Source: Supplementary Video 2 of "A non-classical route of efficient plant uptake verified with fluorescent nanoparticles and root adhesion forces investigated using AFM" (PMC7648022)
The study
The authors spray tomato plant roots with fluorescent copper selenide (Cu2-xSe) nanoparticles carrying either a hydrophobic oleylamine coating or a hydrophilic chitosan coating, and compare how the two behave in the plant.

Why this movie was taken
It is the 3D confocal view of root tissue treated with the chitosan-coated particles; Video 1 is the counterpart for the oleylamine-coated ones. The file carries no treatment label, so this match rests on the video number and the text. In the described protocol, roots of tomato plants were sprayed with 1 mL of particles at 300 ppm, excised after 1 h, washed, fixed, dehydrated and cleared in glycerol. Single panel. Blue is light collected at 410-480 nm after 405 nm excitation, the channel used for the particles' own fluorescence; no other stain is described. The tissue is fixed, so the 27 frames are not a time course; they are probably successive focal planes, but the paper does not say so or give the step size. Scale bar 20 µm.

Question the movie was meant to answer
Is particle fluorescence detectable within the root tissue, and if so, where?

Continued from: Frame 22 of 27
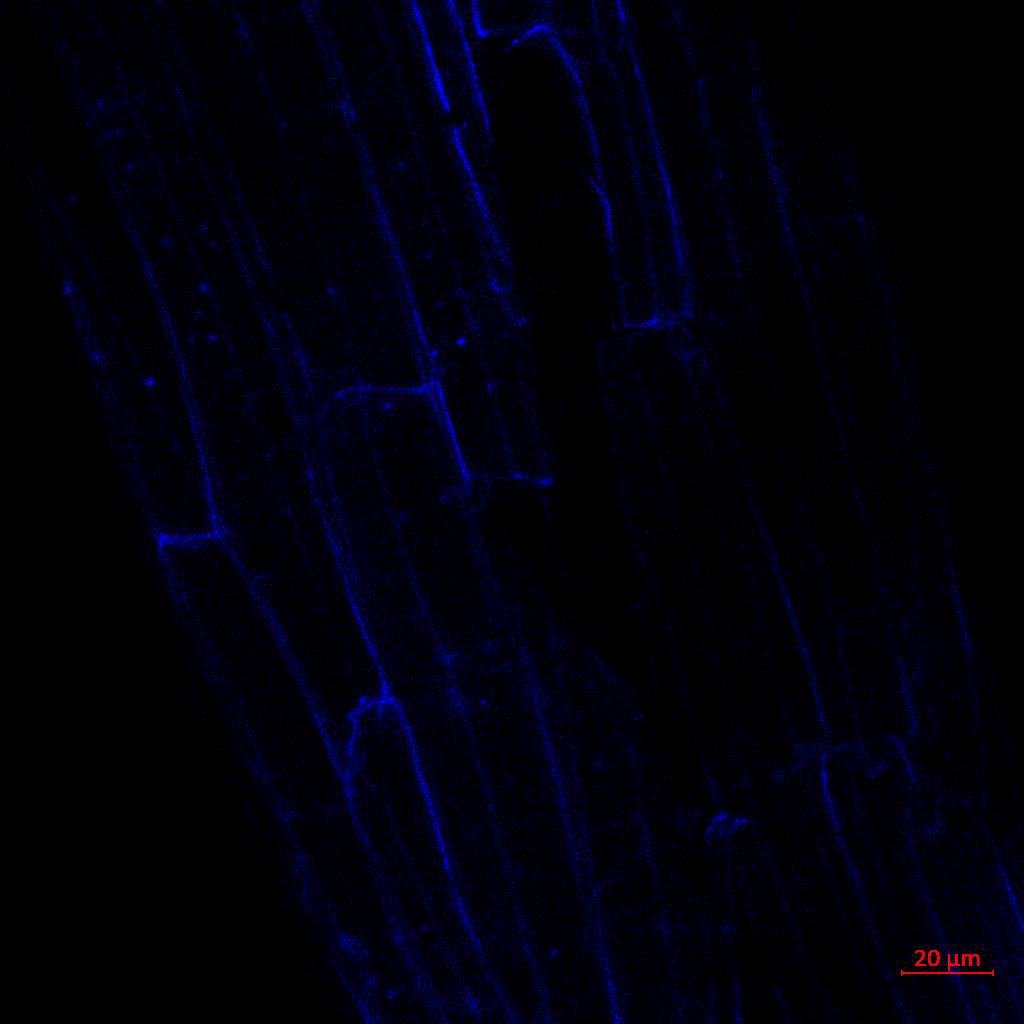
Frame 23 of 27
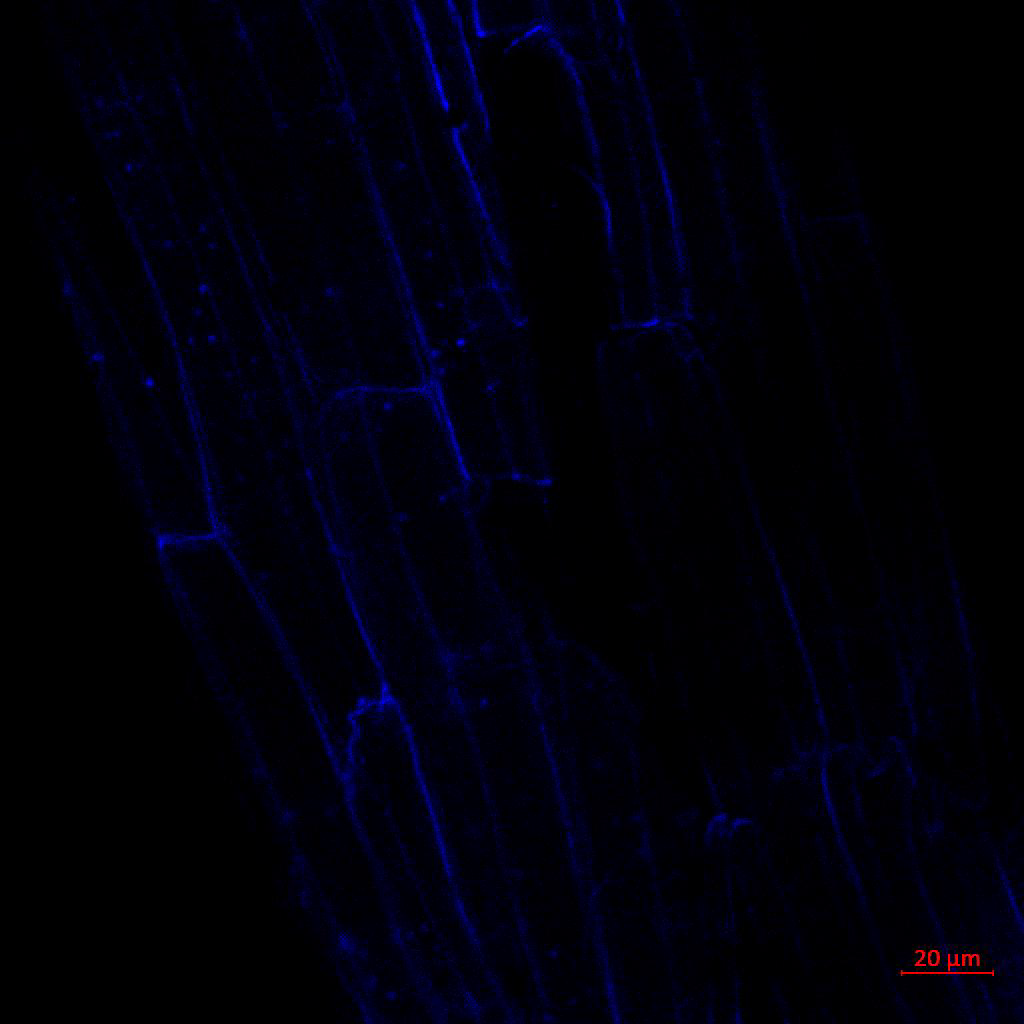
The fixed root has rounded cell ends in two files. Beyond the dark gap, the cross wall's outline curves over a shoulder into the long side wall below, more clearly in this crisp frame than in most earlier ones, where it was already traceable. The middle-file cell's shoulder bends down to meet its neighbour's side wall. Rounded corners in two files fit cells parting at intercellular spaces, or protoplasts rounding up as they shrank in fixation and dehydration.

The doubled side wall below the middle-file cross wall is split near its upper junction, and its lines merge lower down, so the parting is local.

The hooked group looks like two small adjacent arches with faint lines trailing lengthwise, as pleats in a collapsed surface or narrow cell ends might. The arched end near the root's edge keeps its crinkles. Puncta persist and lumens stay nearly dark, so bulk entry remains unsupported.

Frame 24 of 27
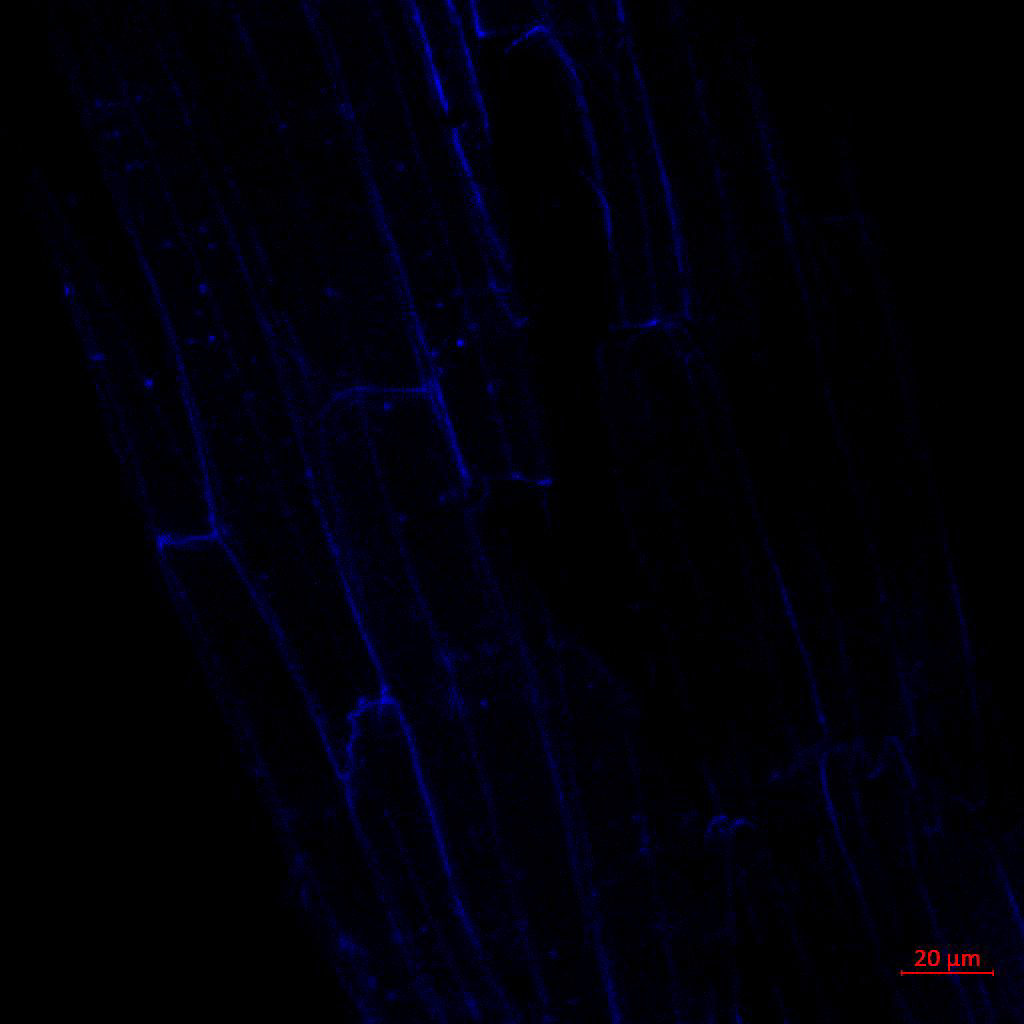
The fixed root shows no new structure here, but a standing corner detail favours cells parting where they meet. At the lower end of the doubled side wall, the cross wall reaching toward the dark gap does not meet it squarely: a faint line curves down from it and back to the side wall, enclosing a dark pocket a few micrometres wide. The same loop can be found in many earlier frames. A small intercellular space at a three-way junction would look like this, though a protoplast rounding away from its corner is still possible.

The paired lines in that side wall continue above the middle-file cross wall, where they lie about 2 µm apart; below it they draw together and merge. A narrow wedge of space between two files would taper in this way, as would two overlapping walls.

Beyond the gap, the second rounded shoulder persists. The crinkled and hooked cell ends and the puncta persist too. Lumens stay nearly dark, and particles and autofluorescence remain unseparated.

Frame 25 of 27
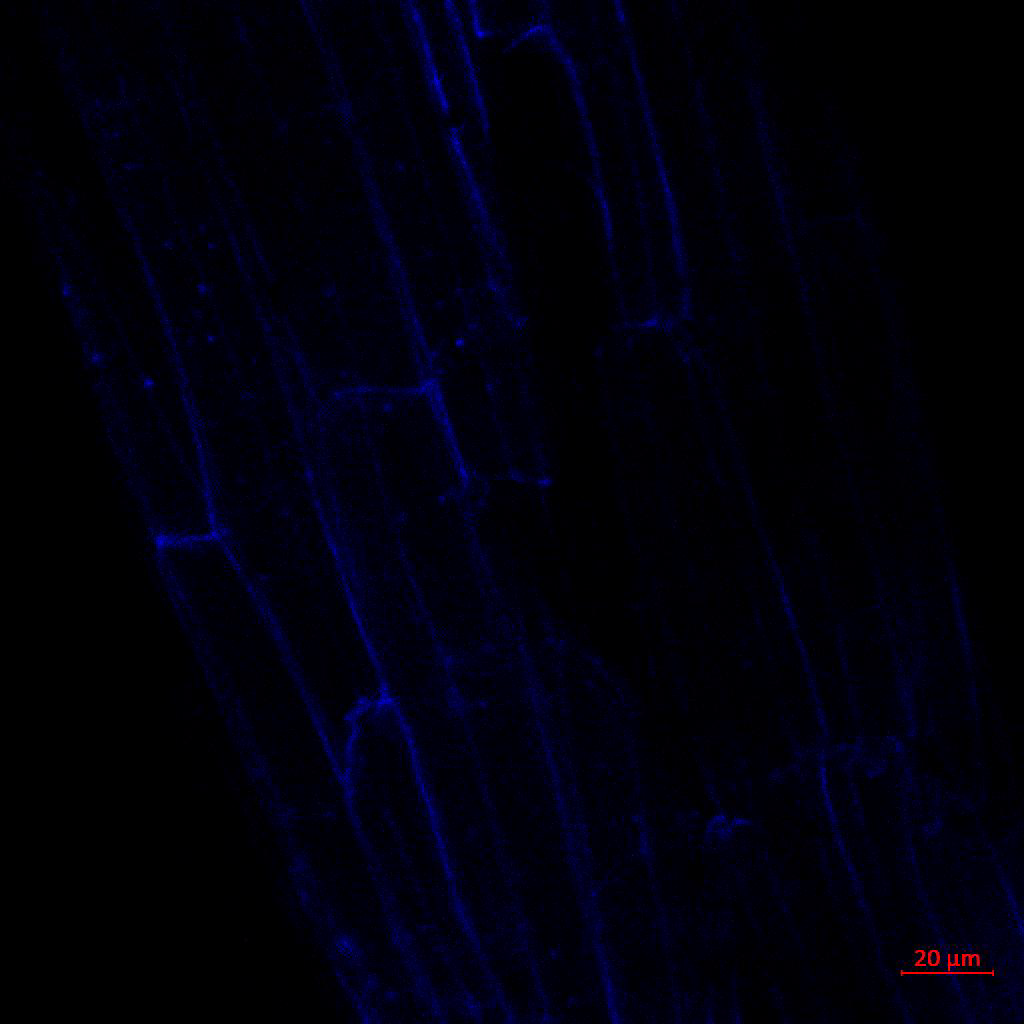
The fixed root gives the dark gap a partial lower boundary. Below the neighbouring cross wall, a faint curved outline bends over a shoulder and can be followed down into a lengthwise boundary; it was already present in earlier frames. The tissue inside this outline carries several times more signal than the gap, so it is probably the rounded end of a cell in the next file, with the gap narrowing past it as a thin dark seam. The gap therefore runs past the ends of cells on both its sides, for well over 100 µm. A long cell's lumen or a lengthwise space between files would both fit.

Near the root's edge, the crinkled cell end looks smoother along its lower limb, with a short spur at its upper bend, in a frame that is softer throughout. The corner pocket and the paired lines beside the middle-file cross wall are harder to resolve for the same reason, which does not count against them.

Outer-file puncta soften in place along with the walls. Lumens remain nearly dark.

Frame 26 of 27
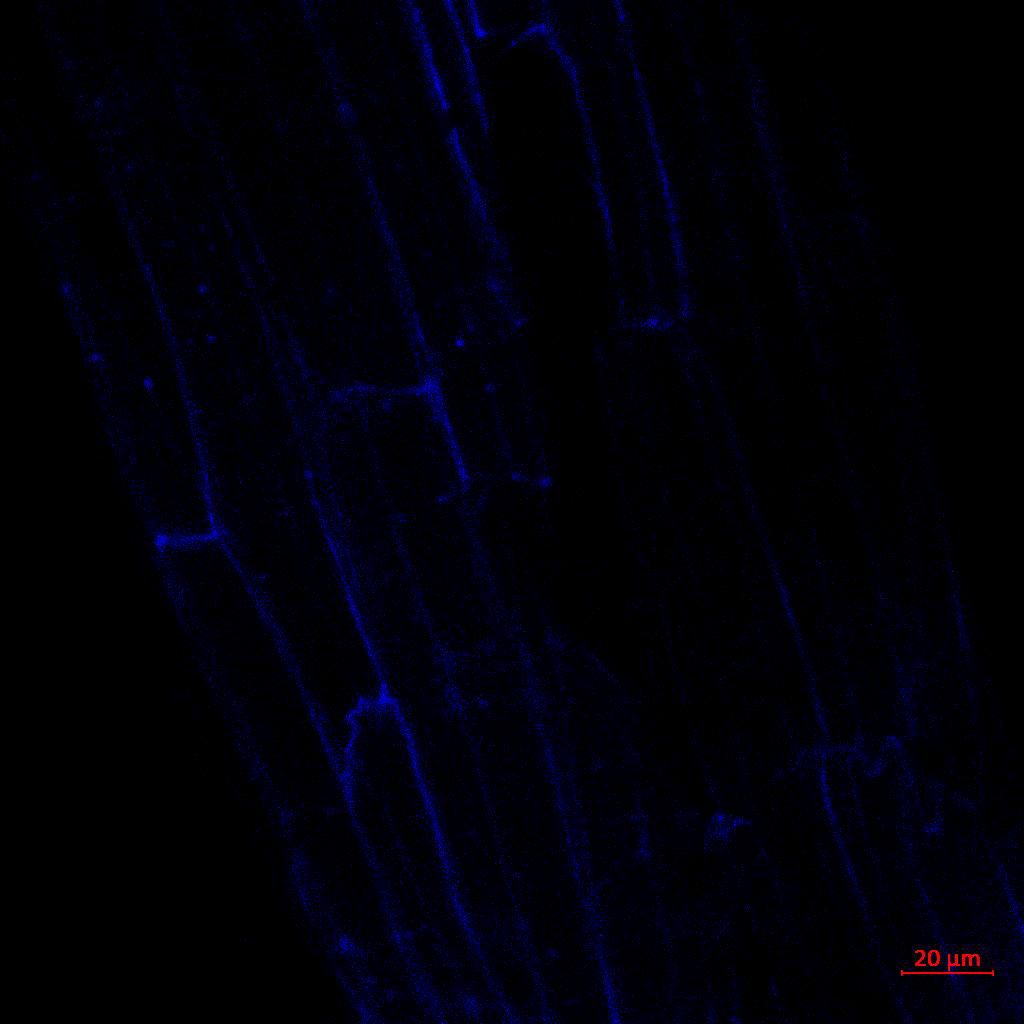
The fixed root's slackened cell ends remain the clearest structure. Near the root's edge, the arched end is stepped along both its top and its lower limb. On the far flank, the sagging cross wall dips and then rises to a sharp peak at the next side wall. Both shapes match the earlier frames. Pleating at two separate cell ends, while the long side walls stay straight, suggests that thin end partitions, or the protoplasts against them, gave way as turgor was lost, probably during fixation and dehydration.

The curved outline below the dark gap and the rounded shoulders in the middle file and beyond the gap are faint but still traceable, so they stand as structure even where grain nearly hides them.

Haze falls, yet the brightest outer-file puncta and the one near the central cross wall stay in place. Lumens remain nearly dark: signal still follows cell borders, without distinguishing particles from autofluorescence.

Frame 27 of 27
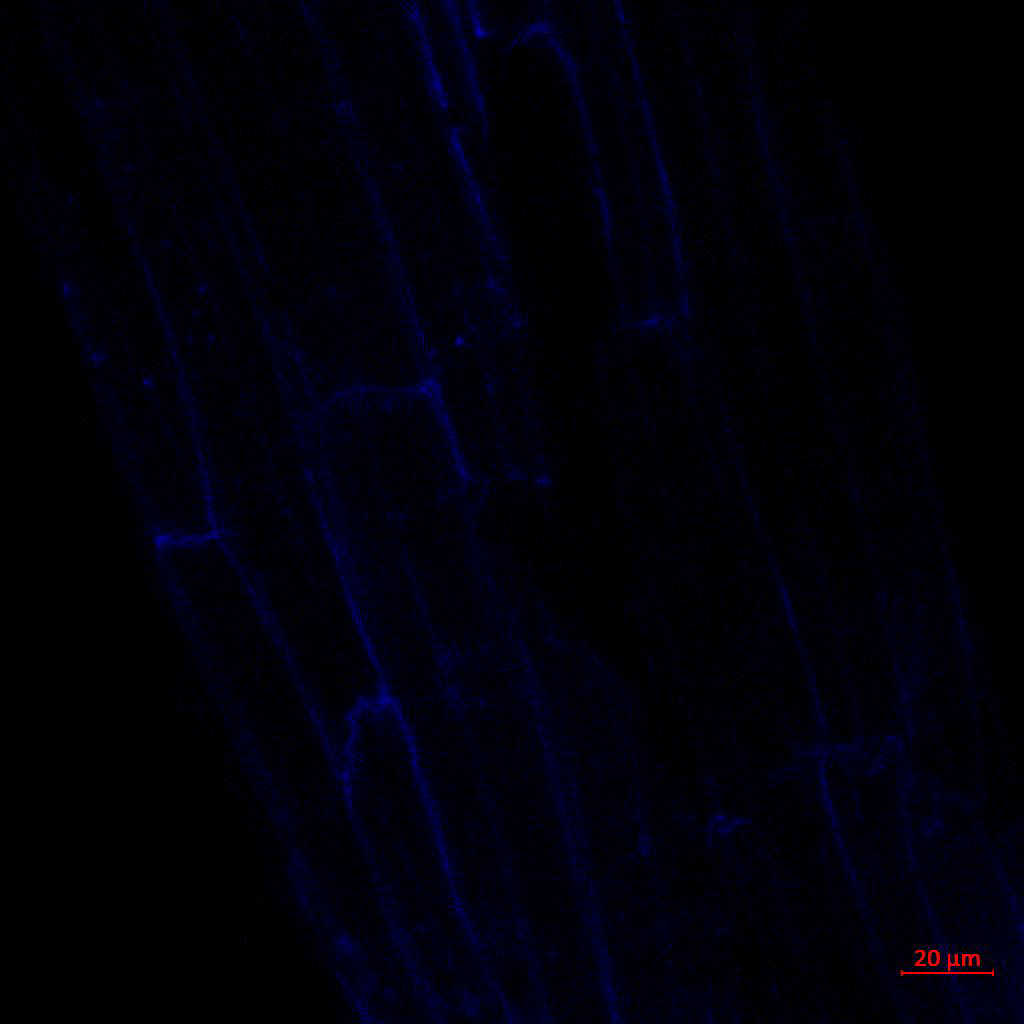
The fixed root ends the series with the layout it began with. The middle-file cell's cross wall still curves into its rounded shoulder, a faint outline that has stayed in one place throughout and varied mainly with the sharpness of each frame. Whether it is a wall at an intercellular space or a shrunken protoplast remains open. With all walls wandering by less than about half a micrometre over 27 frames, the movie has sampled essentially one section of the root.

The stepped cell end near the root's edge and the folded far-flank cross wall persist, so slackened end partitions remain the best-supported structural finding. Walls and puncta dim together in this last frame, which says nothing about particle loss in dead tissue.

Fluorescence is thus detectable along cell borders and in scattered puncta inside the root, with nearly dark lumens. That is compatible with chitosan-coated particles held along the apoplast, but without an untreated root, wall autofluorescence explains the borders equally well.

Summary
This fixed tomato root, about 165 µm across, consists of long cells in parallel files, separated by side walls and cross walls. In life, water and solutes move inward through the walls or from cell to cell, and in tomato the wall route meets an exodermal lignin cap as well as the endodermal Casparian strip [PMC11757151]. The series tests where sprayed chitosan-coated particles lie along those routes after about an hour. It is not a time course, so frame numbers give order only.

From frame 1 to frame 27, signal follows cell borders and scattered puncta, while most interiors stay nearly dark. Walls, puncta and fine outlines keep their places to within about half a micrometre, and frames 9 and 21-22 resemble frame 1 or 2 about as closely as immediate neighbours do. In the companion movie of the oleylamine-treated root the view does travel through the tissue and puncta pass out of focus within about a dozen frames. This movie therefore shows essentially one optical section, repeated with small changes in brightness, haze and sharpness; it gives little information about depth. Frames 22-23 resolve the finest structure; frames 16, 17 and 27 are dimmer almost everywhere, which is no evidence of particle loss. Crumpled cell ends near the root's edge and on the far flank probably record shrinkage during fixation and dehydration.

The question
Partly answered. Fluorescence in the particle channel is detectable within the root tissue: along side walls, cross walls and their junctions, and in small puncta from the near edge to the central files, with few on the dimmer far flank. Frames 1, 9 and 22 show this best, and frame 27 retains the pattern. Lumens carry roughly a tenth of the brightest walls' signal, giving no support for bulk entry into cells.

The movie does not show that this fluorescence comes from particles. Wall phenolics such as lignin and suberin emit in the blue, and aldehyde fixation can add signal [PMC7288016]. The oleylamine-treated root in the companion movie also has fluorescent borders and puncta, so borders alone do not mark the chitosan coating. No untreated root or separate wall or membrane marker is shown, and the images cannot separate wall from adjoining membrane or thin cytoplasm. Apoplastic retention is compatible, not demonstrated.

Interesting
Puncta recur at fixed positions, including the outer files and beside the central cross wall (frames 1, 7, 22, 27). They could be particle clusters, phenolic deposits or plastid remnants. I am confident they are real bodies, but not of their identity. Emission spectra against untreated roots, with electron microscopy and elemental mapping for copper and selenium, would test this.

Borders fluoresce unevenly: some cross walls and inner side walls are about three to six times brighter than the outer boundary (frames 1, 22). In Arabidopsis, positively charged polymer particles sheathed the root surface instead of entering [PMC9712430]; no such sheath is seen here. Washing, a tilted surface, wall chemistry or local particle binding could explain it. The unevenness is clear, its cause unknown. Untreated and free-chitosan controls, with pectin and phenolic stains, would help.

A dark gap, about 20 µm wide and over 100 µm long, carries only about a quarter of the signal of nearby lumens and runs past the ends of cells on both sides (frames 1, 17, 25). It may be a long cell's lumen or a space between files. A wall stain in a true focal series would decide.

Some cell ends are pleated while long side walls stay straight (frames 1, 22, 27). Thin end walls may have buckled, or protoplasts shrunk. I am fairly sure of the folding, and less sure which layer folds or whether treatment contributed. Imaging living, then fixed, treated and untreated roots with wall and membrane dyes would separate these.

